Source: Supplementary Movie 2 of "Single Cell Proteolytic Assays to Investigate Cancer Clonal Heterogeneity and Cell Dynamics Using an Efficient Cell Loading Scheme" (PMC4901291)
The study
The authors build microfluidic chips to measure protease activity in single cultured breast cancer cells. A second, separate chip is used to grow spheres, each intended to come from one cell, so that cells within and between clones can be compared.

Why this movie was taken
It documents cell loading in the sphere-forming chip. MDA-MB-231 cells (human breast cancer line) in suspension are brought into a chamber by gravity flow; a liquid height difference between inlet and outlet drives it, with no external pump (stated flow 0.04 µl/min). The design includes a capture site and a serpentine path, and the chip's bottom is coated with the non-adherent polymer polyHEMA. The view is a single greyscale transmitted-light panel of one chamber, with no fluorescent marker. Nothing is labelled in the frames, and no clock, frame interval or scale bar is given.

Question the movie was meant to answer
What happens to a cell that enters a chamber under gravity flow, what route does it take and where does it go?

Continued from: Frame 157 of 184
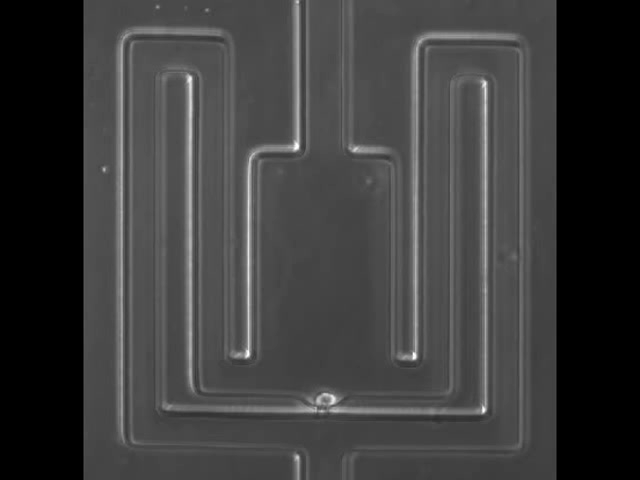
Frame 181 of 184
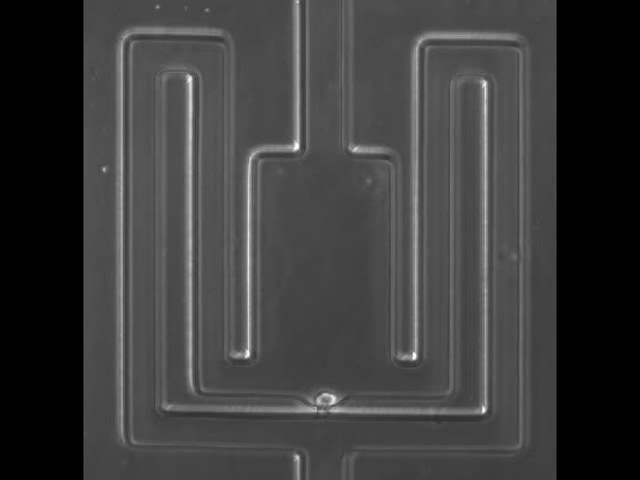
The capture site is holding the tumour cell. For 24 more frames it neither slips through the gap nor drifts back, although at its earlier chamber pace it would have travelled more than two diameters. This hold is far longer than any earlier pause, making repeated images an unlikely explanation and strengthening the case for mechanical blockage.

The cell's outline barely changes, and its flatter gap-facing side does not lengthen into a tongue. In micropipette aspiration, cells flow inward once suction exceeds what cortical tension can resist; here the gravity-driven pressure is probably below that threshold, or acts too briefly for visible creep. The cell shows no blebs or spreading, though this does not prove viability.

The route is answered for this cell: neck, chamber, then gap, not the serpentine arms. No second cell arrives, so the movie does not test whether the plug diverts later cells, and sphere growth lies beyond it.

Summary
The chip uses flow, rather than cell movement, to place one MDA-MB-231 cell at a narrow gap. No clock is shown, so times are frame numbers, and the image updates only about every three frames. The chamber was empty at frame 1. By frame 19 a compact cell had entered the neck, where medium carried it a little more than one cell diameter per update. It reached the mouth at frame 28 and slowed smoothly as the medium spread into the wider chamber. From about frame 55 it moved at roughly a quarter of its neck speed, near the midline and without arrest, so it gave no sign of gripping the polyHEMA floor. It lost about 15% of that pace as it neared the arm entrances (frames 112–133), then sped up toward the gap, roughly doubling its pace by frame 149. By frame 157 it had lodged in the funnel, and it was still there at frame 181. Cortical tension and internal stiffness probably kept it from squeezing through.

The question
The movie answers this clearly for one cell. Medium carried the cell through the neck (frames 19–28) and down the chamber near its midline (frames 32–122). The cell then passed both serpentine entrances (frames 133–145), accelerated into the funnel and stopped at the capture gap (frames 149–181). It neither took the bypass nor passed through the gap while watched. For cells in general the answer is only partial. This cell stayed close to the axis, so the movie does not show where a cell near a side wall would go. No second cell arrived; the paper's Movie 3 shows that case, with a later cell turning aside above an occupied gap and leaving by a serpentine arm. Capture efficiency, viability and sphere growth are not shown.

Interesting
First, the trapped cell is nearly twice as wide as the gap, looks broad across the funnel and grows no visible tongue (frames 157–181). A closely matching chip has a 10 by 15 µm opening and only 50 Pa across the whole device (PMC4904376). Even a cortical tension as low as a T cell's, about 150 pN/µm (PMC10225623), would need roughly ten pascals to overcome at such a gap, and one chamber probably receives only part of the total. I am confident that it holds, but unsure why. Raising the liquid height stepwise, with and without blebbistatin or latrunculin, would test this.

Second, the cell's long axis swings from one diagonal through crosswise to the other, first in the neck and mouth (frames 19–37) and then back in the chamber (frames 64–117). Its outline shrinks near each crosswise pose and broadens afterwards, and in the chamber a small lobe is carried round with the turn. That fits an irregular body "kayaking" in floor-to-ceiling shear, a known orbit for elongated particles (PMC8000912), better than cortical reshaping, though focus may contribute. Fast focal stacks of membrane-labelled cells, compared with fixed cells, would separate these.

Third, the cell slowed only slightly beside the arms, then accelerated and moved inward (frames 112–149), so the open gap drew a substantial share of flow. In Movie 3, where the gap is already plugged, a cell on nearly the same line falls to about half its chamber pace by the arm entrances and below a third before it turns aside. The matching chip was designed with lower resistance through the gap than through the serpentine (PMC4904376). I am fairly sure of the direction, but not of the exact share, because the cell's own size complicates this. Tracer beads, before and after capture, would measure the split.

